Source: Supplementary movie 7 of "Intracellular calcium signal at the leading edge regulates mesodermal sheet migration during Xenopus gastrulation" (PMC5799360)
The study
The authors image calcium in the leading edge mesoderm (LEM), the front of the mesodermal sheet that migrates during gastrulation, using explants on fibronectin-coated glass, and test what altering calcium does to the cells.

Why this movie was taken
It is the uncaging experiment. Embryos were injected dorsally at the four-cell stage with caged IP3 (a light-released molecule that can release calcium from internal stores) and mRNAs for the markers. Explants were illuminated with UV for 3 s to uncage it. Left: membrane-targeted RFP, showing cell outlines. Right: the same field as the YFP/CFP ratio of the FRET calcium sensor YC-Nano3GS, in pseudocolour (no colour bar; warmer colours presumably mean higher calcium). Speckle outside the tissue is probably ratio noise. Spinning disk confocal, 20x objective; no scale bar. The printed clock runs from -390 to 765 s; zero is presumably the uncaging, but this is not stated. The explant is probably a dorsal marginal zone explant.

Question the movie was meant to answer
How do the calcium signal and the protrusions of LEM cells compare before and after IP3 uncaging, and in which cells?

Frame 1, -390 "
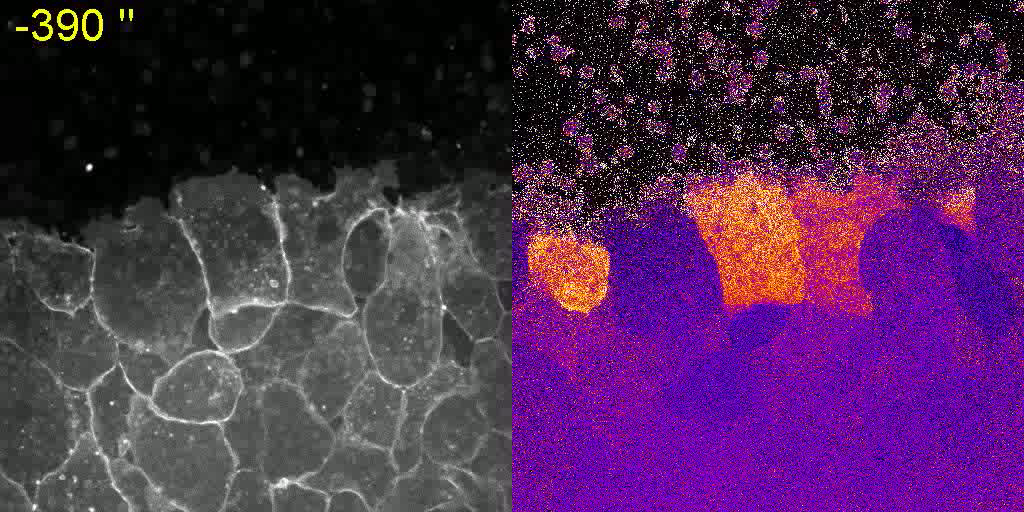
Leading edge mesoderm cells are crawling on fibronectin as a cohesive sheet, and before any uncaging their calcium levels already appear to differ from cell to cell. In the gastrula this tissue leads the mesoderm across the fibronectin-lined blastocoel roof. Front cells grip the matrix through integrins and extend actin-driven lamellipodia, while cadherin contacts hold them to the followers behind. Calcium can influence this machinery through actin regulators, myosin and adhesion turnover. IP3 opens receptor channels on the endoplasmic reticulum, so the UV flash should release stored calcium and test whether a rise alters protrusions.

Here the membrane RFP shows front-row cells spreading thin, ragged-edged lamellae onto the free substrate, with followers packed behind them along bright, continuous contacts. The YC-Nano3GS ratio is high throughout one broad front cell and a smaller front-row cell, and intermediate in the broad cell's other neighbour. The front cell between the two high ones is low, as are most followers. These steps follow cell borders, so the signal is not spreading evenly through the sheet. The high cells are probably in spontaneous calcium transients, though one frame cannot separate these from stable differences, and weak sensor signal could distort the ratio in thin edges.

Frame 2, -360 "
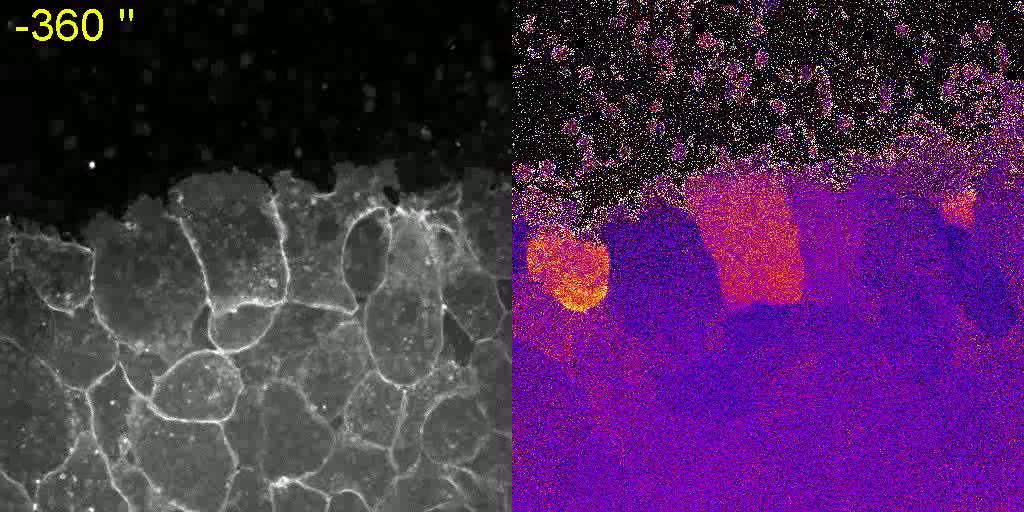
The broad front cell and its intermediate neighbour are clearing calcium from their cytoplasm. Over 30 s the YC-Nano3GS ratio falls in both: the broad cell drops to an intermediate level, while the neighbour comes close to the level of the followers. That favours spontaneous transients over stable differences for these two cells. Most likely release or entry has slowed, and pumps on the endoplasmic reticulum and plasma membrane are now winning; the sensor's own unbinding may add some lag.

The small front-row cell has only begun to fall, chiefly toward its front, and stays the highest cell in view, while a small patch at the margin further along the front also remains raised, so cells are not resetting in unison. The ratio still steps sharply at the border between the two falling cells, so calcium is not equilibrating freely between them, though their shared decline could reflect a linked trigger or chance.

Membrane RFP shows nearly the same outlines and contacts, with only slight changes in the ragged lamellar margin. Any effect of this calcium drop on protrusion is therefore small or delayed.

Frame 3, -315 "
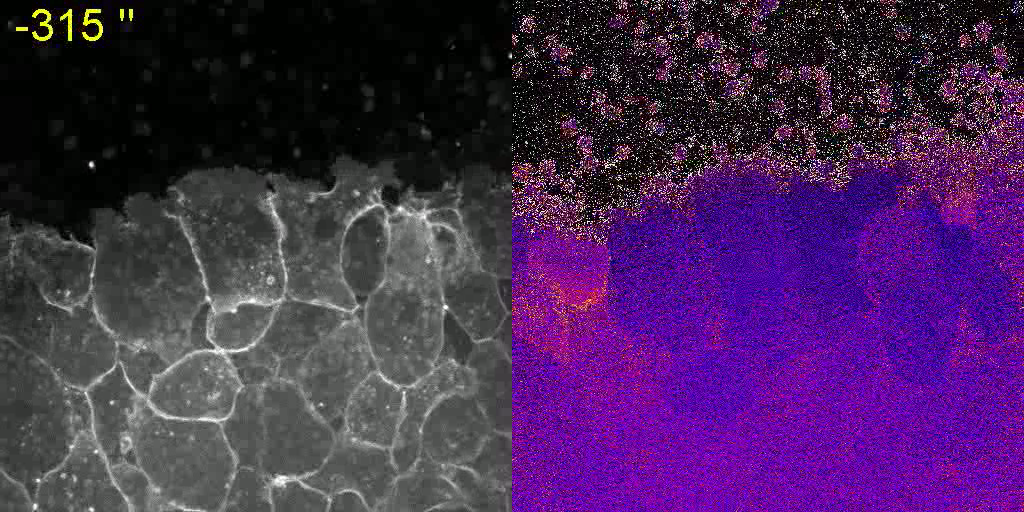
The front-row cells have almost finished clearing their calcium, each on its own schedule. The broad cell has lost its remaining elevation in 45 s, and it and its formerly intermediate neighbour now sit slightly below many followers in YC-Nano3GS ratio. A return from high to low within about 75 s confirms a transient in the broad cell. The low endpoint may be its resting level or an undershoot, with pumps still running after release has stopped.

The small front-row cell is now following, later. Its ratio drops throughout but stays highest along its rear border, where it was already strongest at -360 s. Slower clearance there, or a thicker cell body, could explain that gradient. The marginal patch further along also fades, so transients end without any UV trigger.

The cell contacts hold. The neighbour's lamella reaches slightly further over free substrate, too little to link to its calcium fall.

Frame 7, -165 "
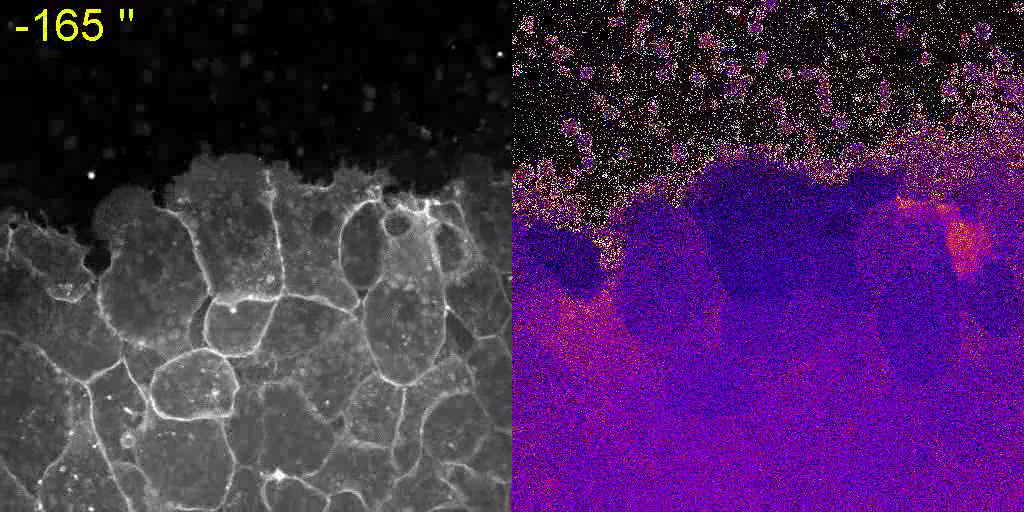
The small front-row cell finishes clearing its calcium and loses much of its side contact with the neighbouring front cell. Within 30 s its YC-Nano3GS ratio drops below that of its followers, as membrane RFP reveals a gap at their former border, which persists to -165 s. Cortical contraction or weakened cadherin adhesion could have pulled the border apart. The coincidence suggests, but cannot prove, a link to the transient. The neighbouring front cell's side margin pulls back as the gap opens, then pushes out a smooth, rounded lobe while its ratio stays low.

The broad cell falls slightly further and its formerly intermediate neighbour stays level, so this looks like a low baseline, or a prolonged undershoot. The broad cell's front advances steadily meanwhile.

Further along the front, a small wedged cell beside converging contacts starts to rise at about -210 s and is high by -165 s. A nearby marginal spot had brightened first, from about -240 s, although thin edges there make its ratio less certain. Cells still fire locally without UV.

Between the oval front cell and the brighter-membraned cell beside it, a dim round profile appears and more than doubles in area from -240 to -165 s. It is probably a cell from the layer above reaching the substrate; such radial intercalation toward fibronectin has been shown in similar explants (PMC11360141).

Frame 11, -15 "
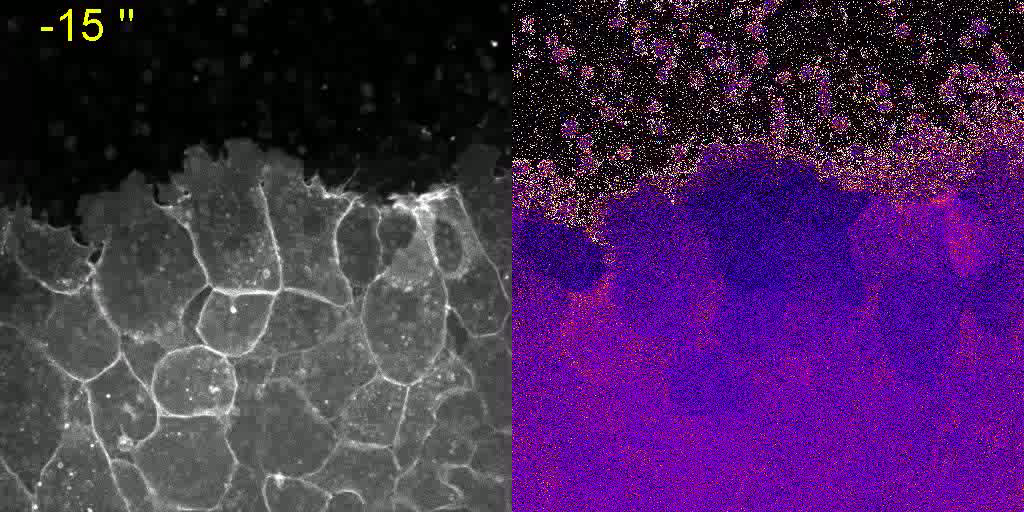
The leading-edge cells end the baseline still protruding and remodelling contacts, as another spontaneous transient subsides. The wedged cell's YC-Nano3GS ratio declines slowly from -135 s but is still clearly raised at -15 s, so its elevation has lasted at least 150 s. Clearance is probably overtaking release or entry only gradually. The marginal spot fades too, while bright membrane gathers beside it, perhaps through contraction or ruffling. Followers behind the small front cell, moderately raised until now, also fall by -15 s.

The gap beside the small front cell shrinks to a small hole while that cell stays low, so the earlier contact loss was largely reversible. The broad cell and the front cell between it and the small one both push their lamellae forward without a visible calcium rise. Protrusion therefore does not need a concurrent large transient.

The broad cell's formerly intermediate neighbour is also low and had been advancing, yet between -60 and -15 s its front collapses, leaving thin fibres probably still attached to fibronectin. A low-calcium cell can thus retract abruptly without UV. The oval cell beside it now reaches the free edge, probably uncovered by that withdrawal. The dim cell next to the oval one keeps enlarging, to roughly three times its -165 s area, as if inserting into the front row.

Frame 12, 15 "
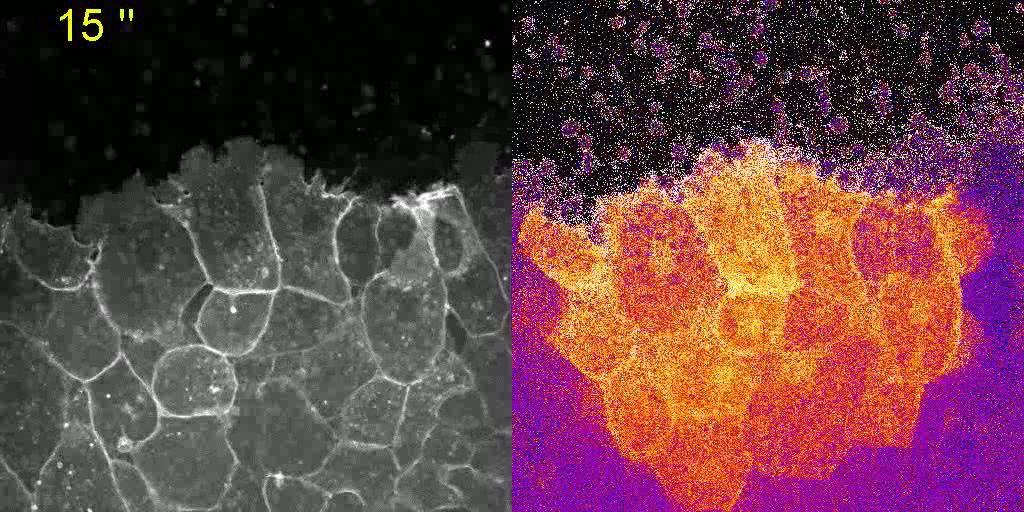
Uncaging has driven a near-simultaneous calcium rise through a contiguous block of mesoderm, from the leading edge back through several rows of followers. Between -15 and 15 s the YC-Nano3GS ratio jumps from low to high in almost every cell of the block, unlike the staggered spontaneous transients, which supports zero as the flash. Freed IP3 is most likely opening receptors on the endoplasmic reticulum.

Much of the block's edge follows membrane RFP borders, and the cells directly beyond rise at the same time but only weakly. Calcium is therefore not sweeping outward through the sheet. The UV spot or uneven caged-IP3 loading probably sets who responds strongly; scattered light freeing a little IP3 could explain the weak rise, though an optical effect of the flash on the sensor is not excluded.

The broad cell, among the lowest before, is now among the highest, especially at its rear, and the small front cell rises too, so neither was left refractory. The front cell between them responds less strongly, except in a round central spot. Similar spots in several followers are probably nuclei, with calcium or sensor behaviour differing from the cytoplasm. Lamellae and contacts barely change, so any mechanical response lags.

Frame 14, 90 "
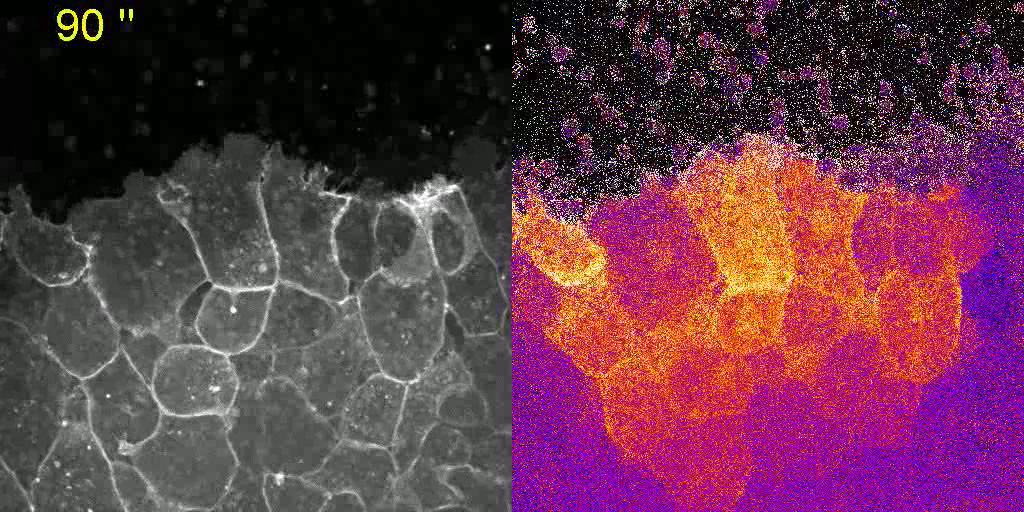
The mesoderm cells are now clearing the uncaged calcium rise, and they do so at very different rates. Most of the block stays high to 60 s, then its YC-Nano3GS ratio falls by 90 s. The rearmost followers approach the level of the weakly raised cells beyond the block, while several front-row cells stay elevated. Probably IP3 is being degraded and pumps are overtaking release; rear cells may also have received less UV or caged IP3.

The broad cell stays high, still strongest toward its rear border. The small front cell climbs further to 60 s, suggesting continued release or entry, and by 90 s is falling except along its rear border. The front cell between them is lower than both, and its round central spot, probably the nucleus, loses most of its excess only by 90 s. These differences still follow cell borders.

Membrane RFP shows the broad cell's lamella advancing slightly and the hole beside the small cell almost closing. The formerly intermediate neighbour, which had collapsed before the flash, keeps its retraction fibres but withdraws no further; its margin beside the broad cell begins to ruffle forward. The oval cell, newly exposed at the free edge, sends out a faint, thin lamella while its calcium is raised. Elevated calcium thus permits protrusion, but the response is not uniform.

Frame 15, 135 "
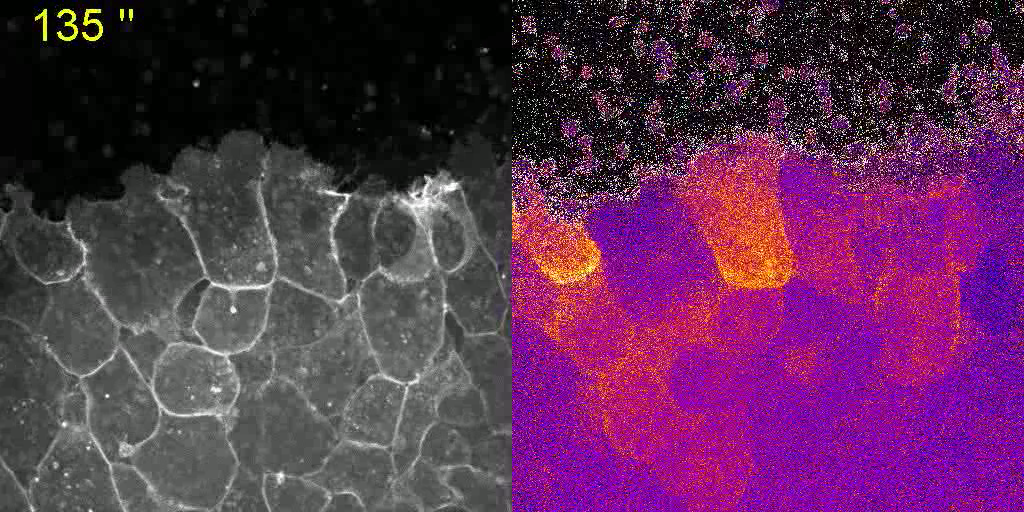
The mesoderm cells have cleared most of the uncaged calcium, leaving the rise concentrated in two front-row cells. By 135 s the formerly intermediate neighbour and the followers directly behind the broad cell have dropped to a low YC-Nano3GS ratio, while some followers toward the small front cell and one large rounded follower remain slightly raised.

The broad cell and the small front cell are falling too, but stay clearly high, strongest along their rear borders. These same two cells were high at the start of the movie, so they may have stronger store release, slower pumps or more IP3 receptor; a larger uncaged IP3 dose is also possible. The sharp step at the broad cell's borders shows little equilibration with its neighbours.

Membrane RFP shows contacts holding. The neighbour's ragged margin beside the broad cell fills in with a spreading lamella, a quick re-advance that more than recovers the ground it lost just before the flash. It coincides with falling calcium, but recovery from the earlier collapse would look the same. The small front cell also edges forward faster than before the flash while its calcium is still high, whereas the equally raised broad cell barely moves, so protrusion does not simply track calcium.

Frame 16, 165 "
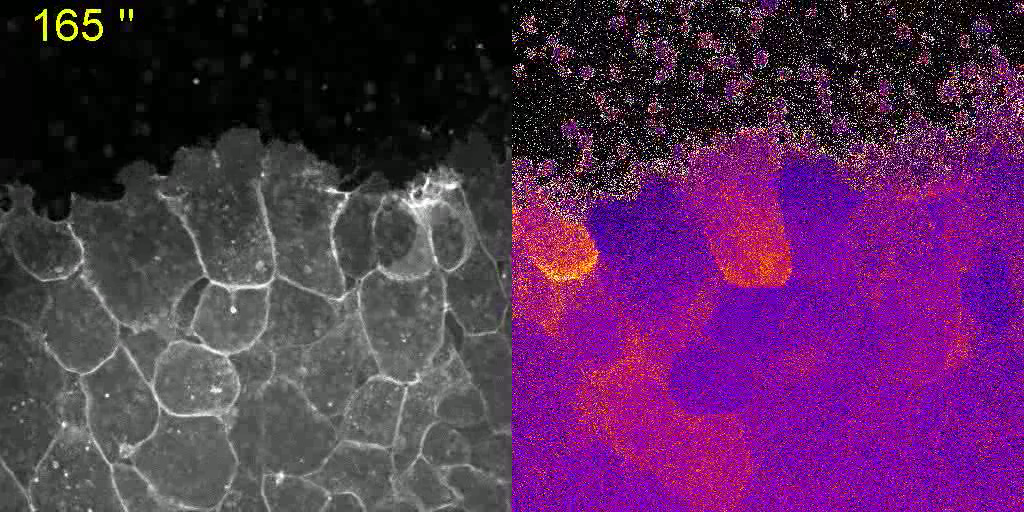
The mesoderm cells keep clearing the uncaged calcium, and now the last two strongly elevated cells are separating. In 30 s the broad cell's YC-Nano3GS ratio drops to an intermediate level, lowest toward its lamella and highest in the rear, while the small front cell falls less and stays high along its rear border. Slower pumping or lingering IP3-driven release could prolong the small cell's rise. The front-to-rear gradient may instead partly reflect cell thickness and weak sensor signal in the lamella.

The front cell between them, the formerly intermediate neighbour and the followers directly behind the broad cell now sit below many surrounding cells. Both front cells were comparably low before the flash, so this may be a return to baseline as much as an undershoot; the cells farther back also still hold their weak rise. Some followers toward the small front cell and the large rounded follower hold a slight elevation with little change, so slow clearance is not confined to the front row.

Membrane RFP shows intact contacts and little change in the lamellae, so this clearance brings no immediate, coordinated protrusion or withdrawal.

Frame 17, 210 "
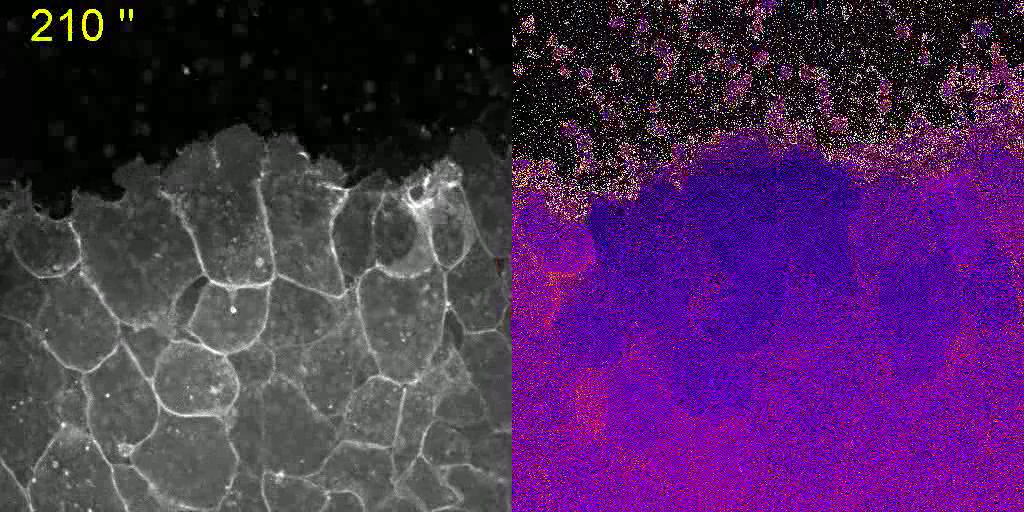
The mesoderm cells have now largely ended the uncaged calcium response, with the last two holdouts falling together. In 45 s the broad cell's YC-Nano3GS ratio drops from intermediate to the low level of its two front-row neighbours, nearly erasing its rear-to-front gradient and the steps at its borders. That favours a slow-clearing transient over a permanently raised set point. The small front cell also falls steeply, but stays slightly above the front cell beside it, with a trace along its rear border.

The decline returns several followers, for example the one behind the wedged cell, to about their level before the flash, leaving much of the responding region below cells farther back. Part of that contrast exists because the cells farther back still keep some of their weak rise. Followers behind the small front cell, moderately raised for most of the baseline, now sit below that level, which could mean stronger pumping, partly emptied stores or the end of whatever kept them raised.

Membrane RFP shows the broad cell's lamella continuing its slow advance and becoming smoother, while contacts hold. Within the bright converging contacts beside the wedged cell a small dim spot opens, perhaps another cell beginning to reach the imaged layer. Neither change can be attributed to uncaging.

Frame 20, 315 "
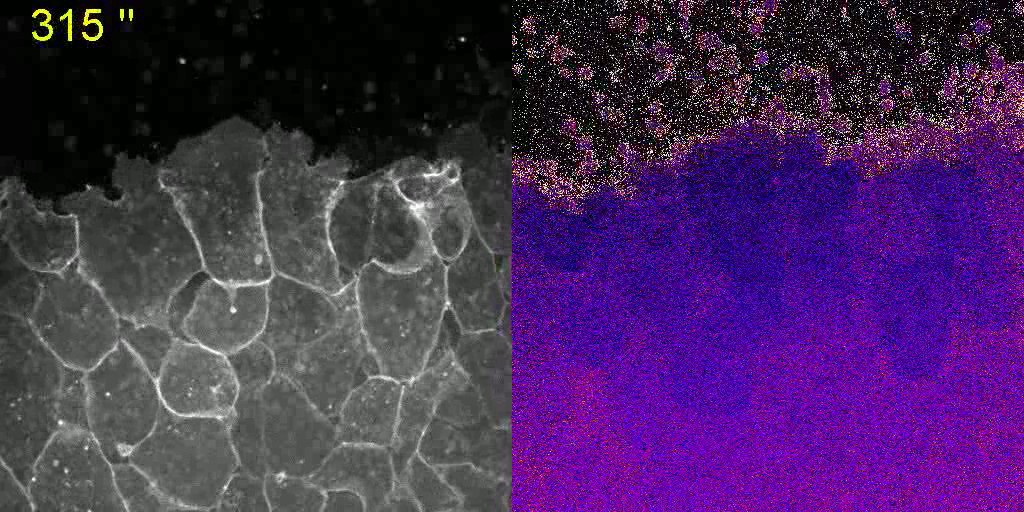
The last mesoderm cell still holding its uncaged rise has now cleared it, and the front row settles into a low-calcium state. The small front cell loses its rear-border trace and most of its elevation by 240 s; by 285 s its YC-Nano3GS ratio lies below the front cell beside it, and it stays low. It was also below its followers before the flash, so return to baseline or undershoot both fit. The wedged cell's area falls on a similar schedule, mostly by 285 s, while the follower behind it stays distinctly low within its borders. The broad cell remains low and shows no second release. The weak rise in cells beyond the block also ebbs, so a faint overall decline is partly recovery; sensor bleaching may add to it.

Membrane RFP shows the broad cell's lamella pushing slowly forward, its neighbour's margin forming small lobes, and the small front cell's margin advancing, probably through actin-driven spreading. The dim spot in the bright membrane beside the wedged cell enlarges into a rounded profile, more like another cell spreading into the imaged layer than a ruffle relaxing. The earlier dim cell next to the oval one has displaced much of the brighter membrane beside it. The oval cell's thin lamella, raised during the calcium rise, is no longer distinct. These changes follow calcium clearance, but similar advance occurred before uncaging.

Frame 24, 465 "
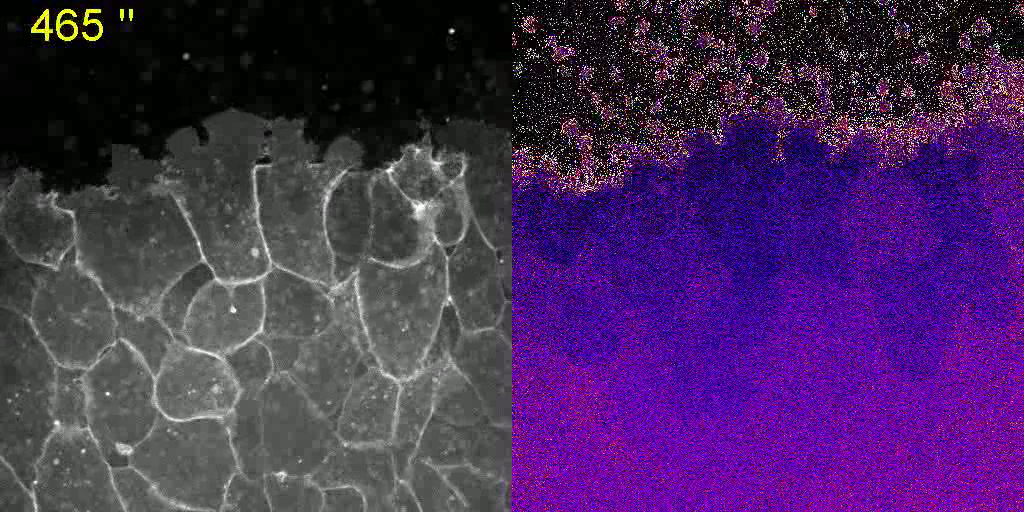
The leading-edge mesoderm cells are now protruding along several stretches of the front at once, minutes after their uncaged calcium rise ended. Membrane RFP shows the broad cell's lamella advancing and gaining a rounded side lobe. Its formerly intermediate neighbour also pushes lobes forward, one of which reaches out in front of the oval cell with a slit of bare substrate between them at first. Actin polymerisation probably drives this, perhaps as contractility eases or as a delayed effect of the transient. The timing alone cannot separate that from the spreading and rounded lobes already seen before uncaging.

Near the converging bright contacts, the recently appeared cell reaches the free edge from 360 s and sends out a ragged lamella with small spikes, while another small profile expands beside it. The front row is therefore growing by apparent cell insertion as well as by protrusion.

The front cells stay low in YC-Nano3GS ratio, with no new strong transient despite the spontaneous activity before the flash. Partly emptied stores or desensitised IP3 receptors could explain this quiet, as could chance.

The broad cell and its neighbour keep their rear contact, but a small gap opens between their lamellae from 360 s and is partly bridged by 465 s. Their protrusions are apparently not fully coupled.

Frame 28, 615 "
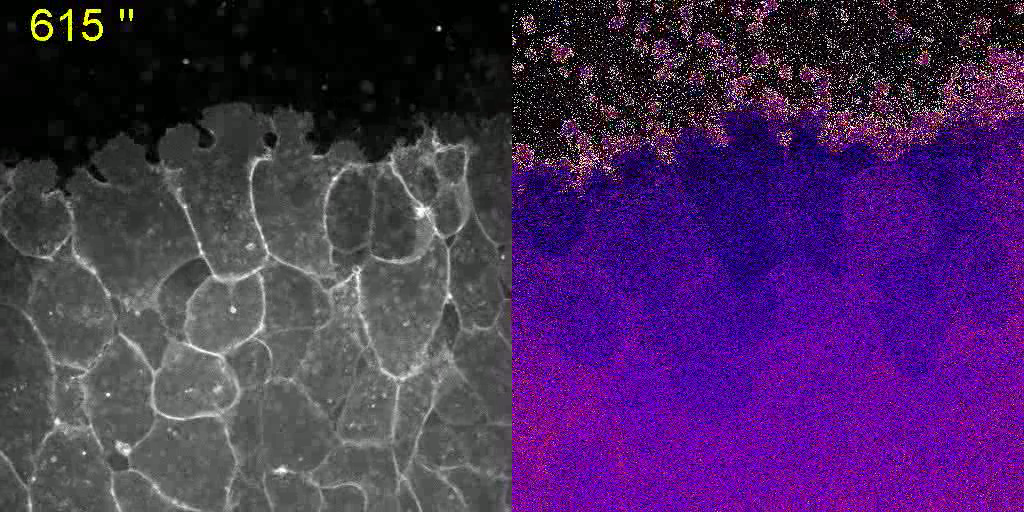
The front-row mesoderm cells keep their calcium low while their protrusions turn lobed. Membrane RFP shows the broad cell's rounded side lobe and central lamella advancing slightly, with a notch left between them. The front cell between it and the small one pushes out a rounded lobe, and a cleft forms beside that lobe by 615 s. The small front cell extends small lobes and now advances more than three times as fast as before the flash, whereas the broad cell advances no faster than it did then. Probably actin drives extension at some sites while membrane between them lags or retracts.

Not every protrusion persists: the neighbour's lobe in front of the oval cell becomes flatter and shorter, so earlier extension there was partly reversible. The oval cell and the dim cell beside it, now of similar size, share a thin, straight border.

No front cell fires again. The broad cell's YC-Nano3GS ratio holds steady slightly below its neighbours', with sharp borders, suggesting cell-specific regulation. Well behind the front, one follower rises modestly at 585 s and begins to fade by 615 s, so cells in this explant can still raise calcium after the flash.

The rear part of the gap between the broad cell and its neighbour closes, leaving a hole nearer the margin, so the sheet stays joined while its lamellae move separately. Delayed uncaging effects and ongoing spreading remain indistinguishable.

